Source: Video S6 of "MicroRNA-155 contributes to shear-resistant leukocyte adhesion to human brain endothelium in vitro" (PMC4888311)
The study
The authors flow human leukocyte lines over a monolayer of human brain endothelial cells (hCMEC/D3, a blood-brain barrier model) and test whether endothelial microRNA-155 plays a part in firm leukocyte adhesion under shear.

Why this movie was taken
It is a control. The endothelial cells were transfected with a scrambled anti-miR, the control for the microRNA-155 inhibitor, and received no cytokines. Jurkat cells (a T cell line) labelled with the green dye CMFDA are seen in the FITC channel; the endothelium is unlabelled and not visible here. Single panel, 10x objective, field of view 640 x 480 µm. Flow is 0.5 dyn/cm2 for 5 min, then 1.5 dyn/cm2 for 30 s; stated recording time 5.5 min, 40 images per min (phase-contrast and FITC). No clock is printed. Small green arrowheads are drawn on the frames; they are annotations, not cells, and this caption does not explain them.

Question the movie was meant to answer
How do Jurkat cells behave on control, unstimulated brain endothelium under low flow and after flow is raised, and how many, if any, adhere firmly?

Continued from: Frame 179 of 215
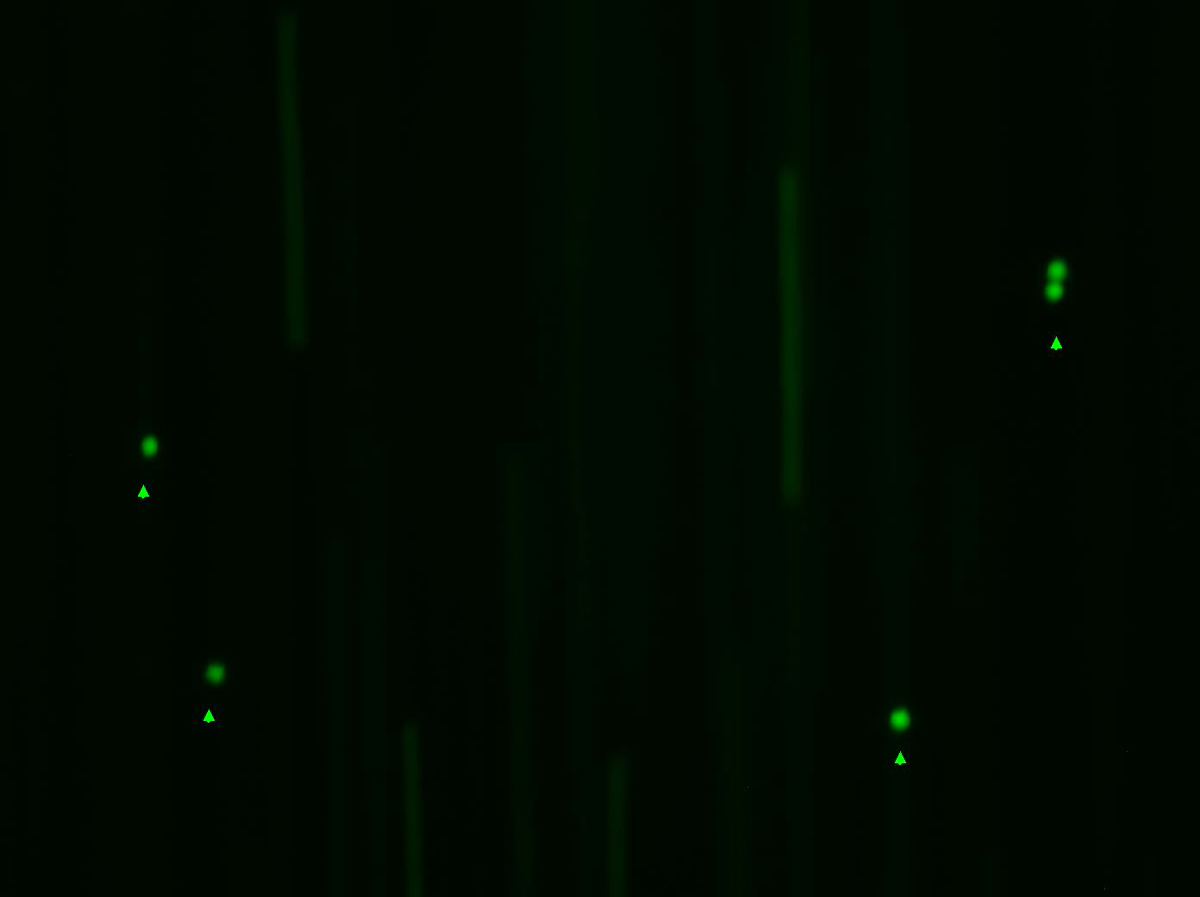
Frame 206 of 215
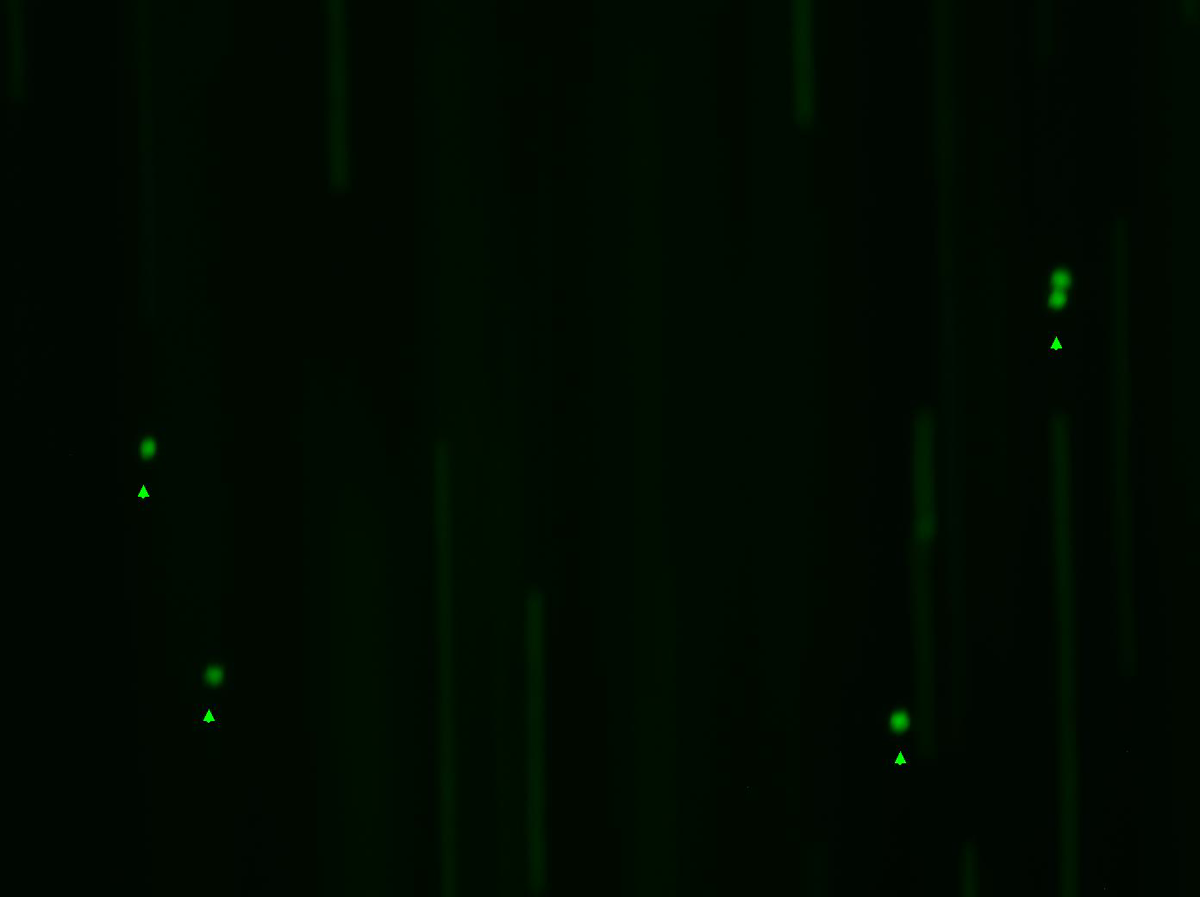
The resting endothelium keeps all five T cells for another 40 s and gains none. The touching pair still creeps, by about 5 µm downstream and in the same order, while the single cells shift by no more than about 1 to 1.5 µm. At roughly 0.13 µm/s the pair moves at about half its earlier rate, so its hold has become somewhat steadier while bonds probably still break and re-form under the combined drag.

At about 296 s the passing tracks look faintly beaded in one image, as if flow pulsed during the exposure. No held cell visibly jumps, so these adhesions tolerate a small disturbance. At about 288 s one T cell swerves about 5 µm beside a single bound cell, where two others swerved 30 s before. Recurrence at one place favours fixed relief of the unseen monolayer over chance tethers.

Newcomers still fail to bind. By the stated protocol, shear should have risen about 7 s ago. A few dim tracks now reach or exceed 245 µm, but typical tracks are no longer than before, so near-wall flow has probably not risen. Resistance to the threefold shear remains unproven.

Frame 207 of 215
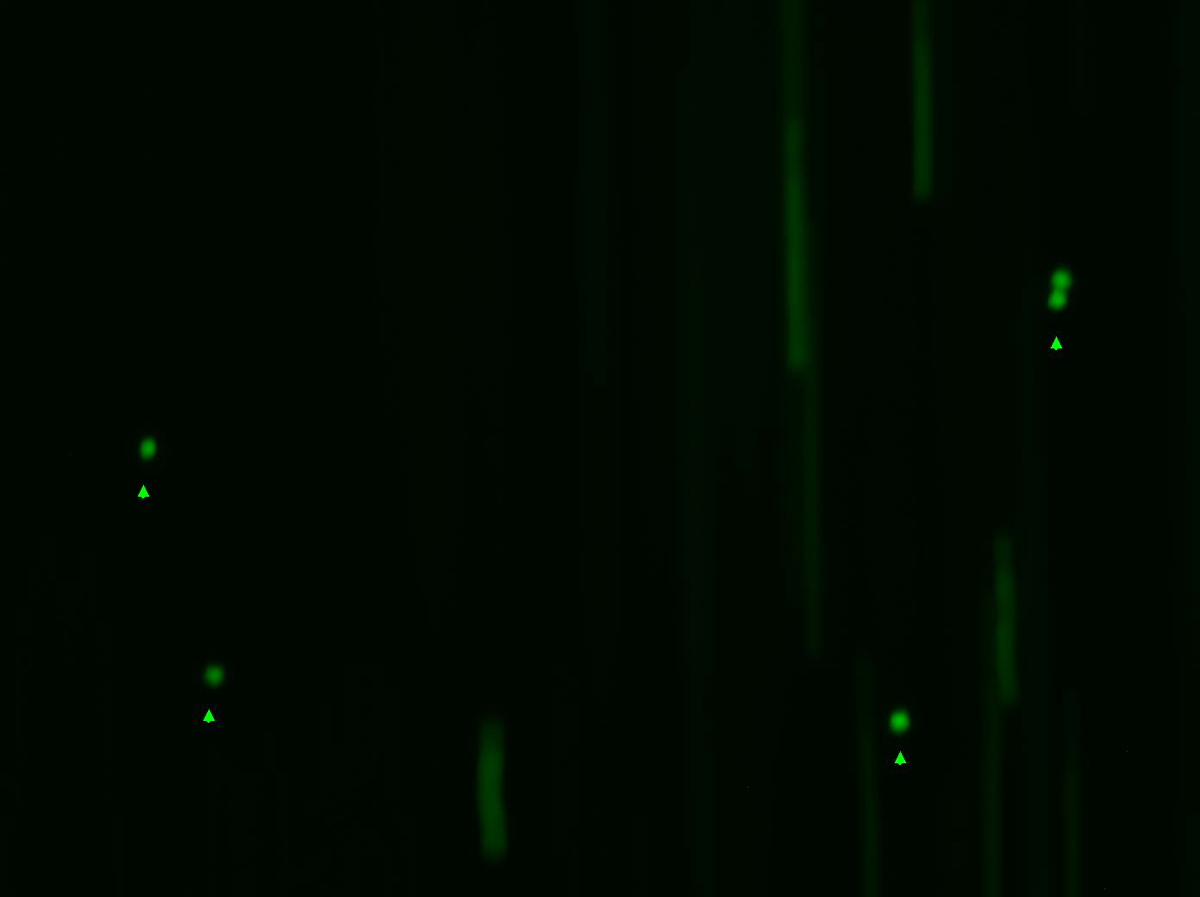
The resting endothelium keeps all five T cells through another 1.5 s. Neither the single cells nor the touching pair shifts by a visible amount, and none is gained, though this is too brief to judge creep.

The passing cells still do not settle which drag these bonds are resisting. Two narrow, bright tracks are only about 77 and 90 µm long. At the earlier recorded fraction they imply roughly 100 to 150 µm/s, close to an unbound cell grazing the wall at 0.5 dyn/cm2 and well below a threefold rise. However, neither has an obvious predecessor 1.5 s earlier. If these Jurkat cells entered from upstream in the same lanes, they averaged more than about 250 to 300 µm/s, so they may have been slowed just here by fleeting tethers or by sinking closer to the monolayer. Faster flow with brief braking, or unchanged flow with cells coming into focus, could explain this. Neither cell is stationary, so firm capture has not increased.

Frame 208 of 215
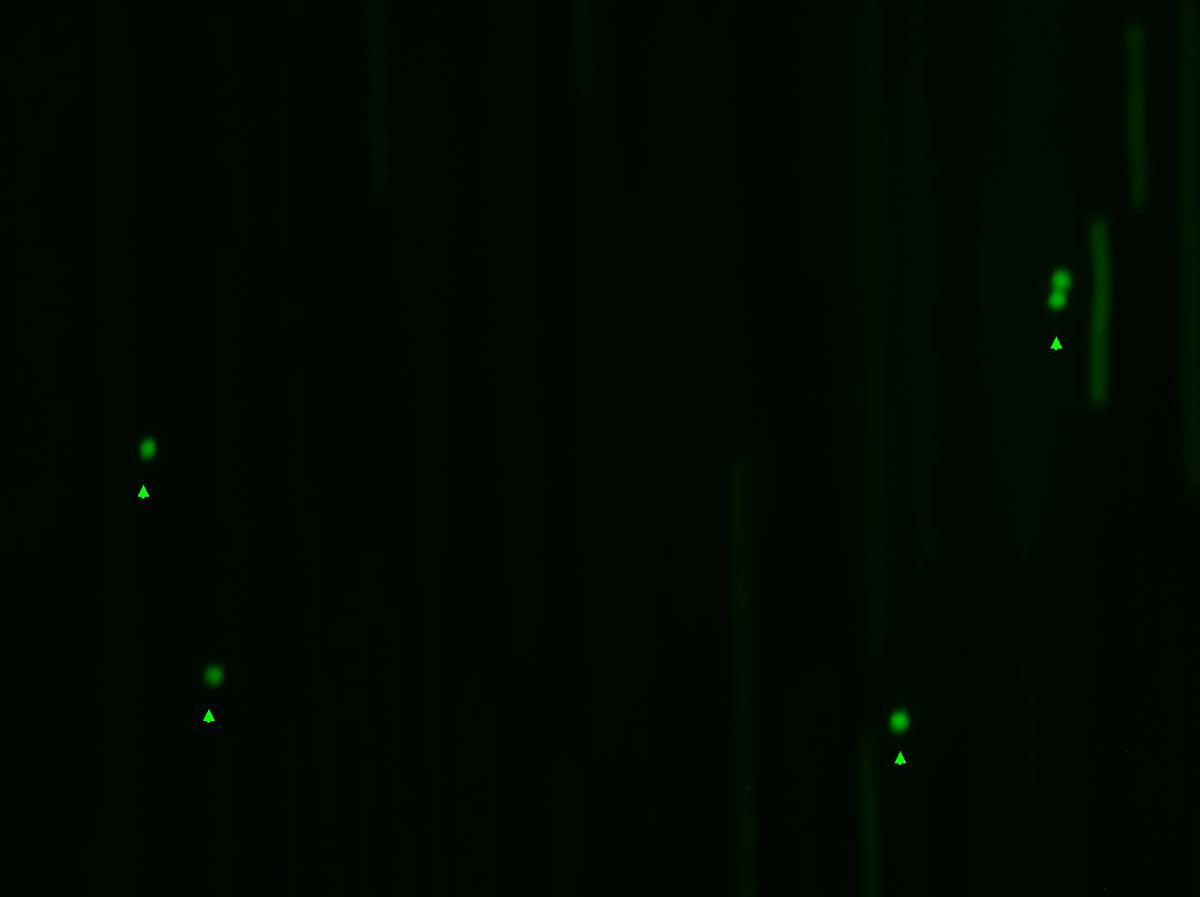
The resting endothelium still holds all five T cells, with no visible shift of the single cells or the touching pair in 1.5 s. If shear rose on schedule, about 10 s ago, basal bonds are now carrying threefold drag without failing, but the passing cells still do not prove that it did.

Two bright, narrow tracks are each about 100 µm long, roughly 125 to 165 µm/s at the earlier recorded fraction, as expected near the wall before the rise. Yet dimmer tracks exceed about 230 to 260 µm, and one Jurkat cell recorded well upstream in the last frame has no clear continuation. To have left the field it would have needed over about 300 µm/s, unless it rose out of focus.

One bright track bows about 3 µm away from the pair while passing some 20 µm to its side. Monolayer relief, or flow disturbed by the pair, could deflect it; no pause or capture is evident.

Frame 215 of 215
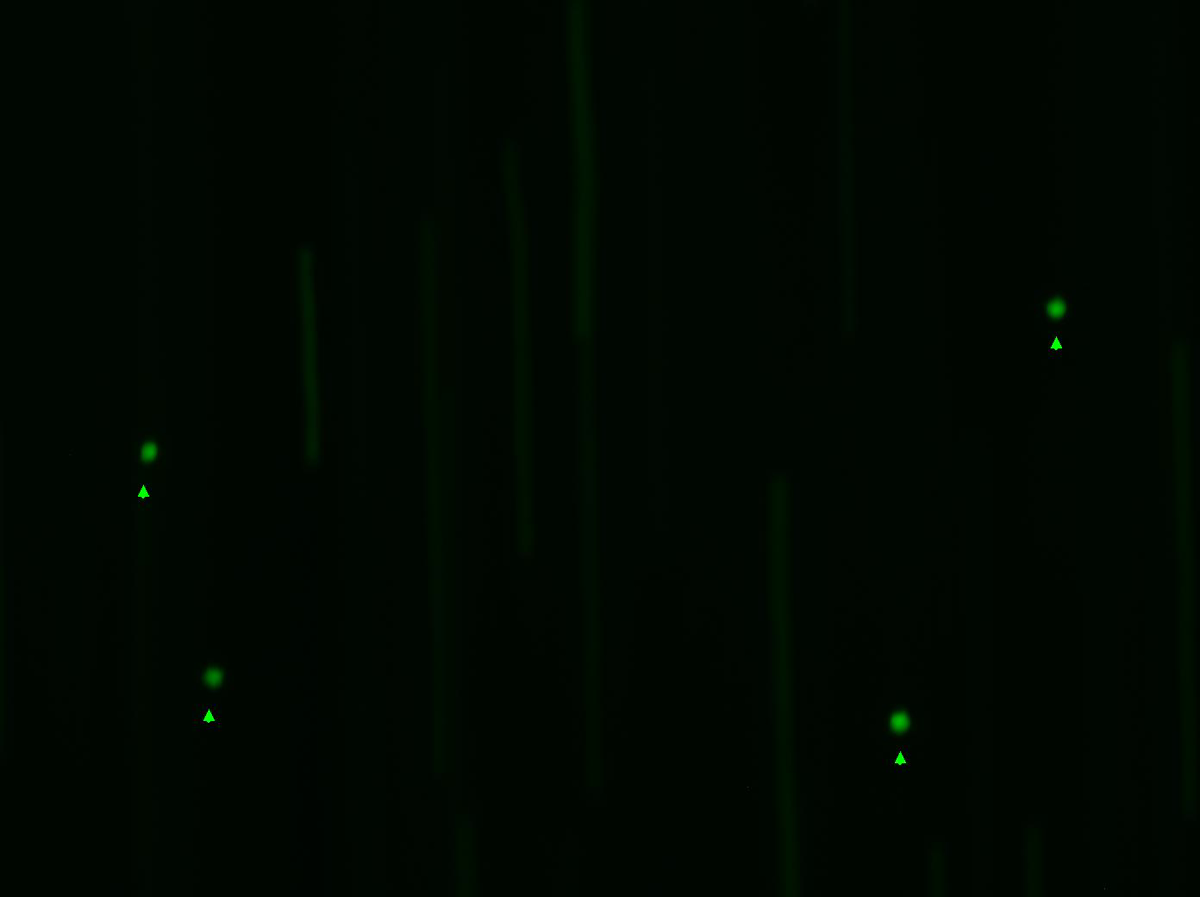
The resting endothelium loses one of its five T cells as the flow over it is jolted. The touching pair is intact for 4.5 s of this 10.5 s interval, and 1.5 s later, at about 316 s, only one Jurkat cell remains, about 5 µm downstream of where the leading member sat. The trailing cell probably detached and nudged its neighbour forward, though which cell left is uncertain.

In that same image the tracks of many passing cells turn into strings of bright beads, so the stream repeatedly slowed and sped up within one exposure. Each of the three single cells, still to within about 0.2 µm per frame until then, steps downstream together by roughly 0.3 to 1.3 µm. Shared, stepwise movement along the flow points to a sudden rise in drag, probably the pump changing to the higher shear, about 16 s later than scheduled. Just before it, one cell seen twice in the same lane averaged only about 120 µm/s. Some later tracks exceed 250 µm, but three images are too few to measure the new speed.

Four round cells remain at the arrowheads; over the last 3 s each stays within about 1 µm, with no visible spreading. Unstimulated endothelium thus supports limited firm adhesion, probably through sparse basal integrin ligands, but its higher-shear test lasts only about 5 s here.

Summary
T cells carried over a brain endothelium stay only if their receptors bond to endothelial ligands strongly enough to resist drag. Here the monolayer is unstimulated, so ligands are probably sparse; neither ligands nor receptors were measured. For the first 70 s almost no labelled cells are present: the cell in the opening image is absent 1.5 s later, together with all haze. The suspension then arrives, first as wide, out-of-focus streaks and from about 95 s as tracks one cell wide. The first capture comes at about 138 s, some 40 s after near-wall traffic begins. Captured cells creep, hop a few micrometres and then hold. Four cells were slow or held by about 194 s, but one soon detached. Two more captures, one by sliding around a bound cell, gave five by about 231 s. These persisted while most near-wall cells passed at 100–250 µm/s and many others paused for one image only. Held cells stayed round, and several crept downstream, as expected if bonds break and re-form. Between 315 and 316.5 s one member of the touching pair left, just as the flow pulsed and the other held cells stepped downstream together. Four cells remained at 321 s.

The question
Partly answered. At low flow, most Jurkat cells pass without binding, a few tether briefly or hop, and a small number hold. Five cells were retained before the probable shear rise (frames 155–211) and four remained at the end (frame 215), each at an arrowhead. If firm adhesion means remaining bound after that rise, the count is four in this field, a low but non-zero baseline. For comparison, the paper's movie of Jurkat cells on cytokine-treated, scrambled-anti-miR endothelium ends with roughly forty or more compact cells in its field, though more cells also seem to be delivered there. Confidence is limited because no clock or flow reading is shown, the beaded tracks and shared jolt place the rise near frame 212 rather than at the stated 5 min, and only about 5 s follow. This control alone cannot show what microRNA-155 does.

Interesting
1. A touching pair formed by about 231 s, crept faster than the single cells, and lost one member at the flow jolt, while all three single cells shifted by about 1 µm or less and held. A bound cell may aid capture yet give a weaker hold. Sure of the behaviour, but it is one pair. Test: compare capture and detachment of paired and single cells across many fields, blocking PSGL-1/L-selectin contacts.

2. "Firm" cells can creep: one single cell moved about 15 µm downstream between 156 and 321 s while staying round. This could reflect bond turnover with little integrin activation. Fairly sure of the movement, since cells creep unequally; unsure of the cause. Test: block VLA-4 or LFA-1, add chemokine or Mn2+, and track cells with the phase-contrast channel.

3. Passing cells swerve repeatedly at fixed places: two within 1.5 s far from any bound cell (frames 176–177), and three at one spot about 30 µm from a bound cell, two at about 259 s and one 30 s later (frames 173, 174, 193). A raised endothelial cell could deflect them and alter wall contact. Moderately sure that the sites are fixed; the cause is unseen. Test: align tracks with phase contrast or a height map, and repeat over a flat coated surface.

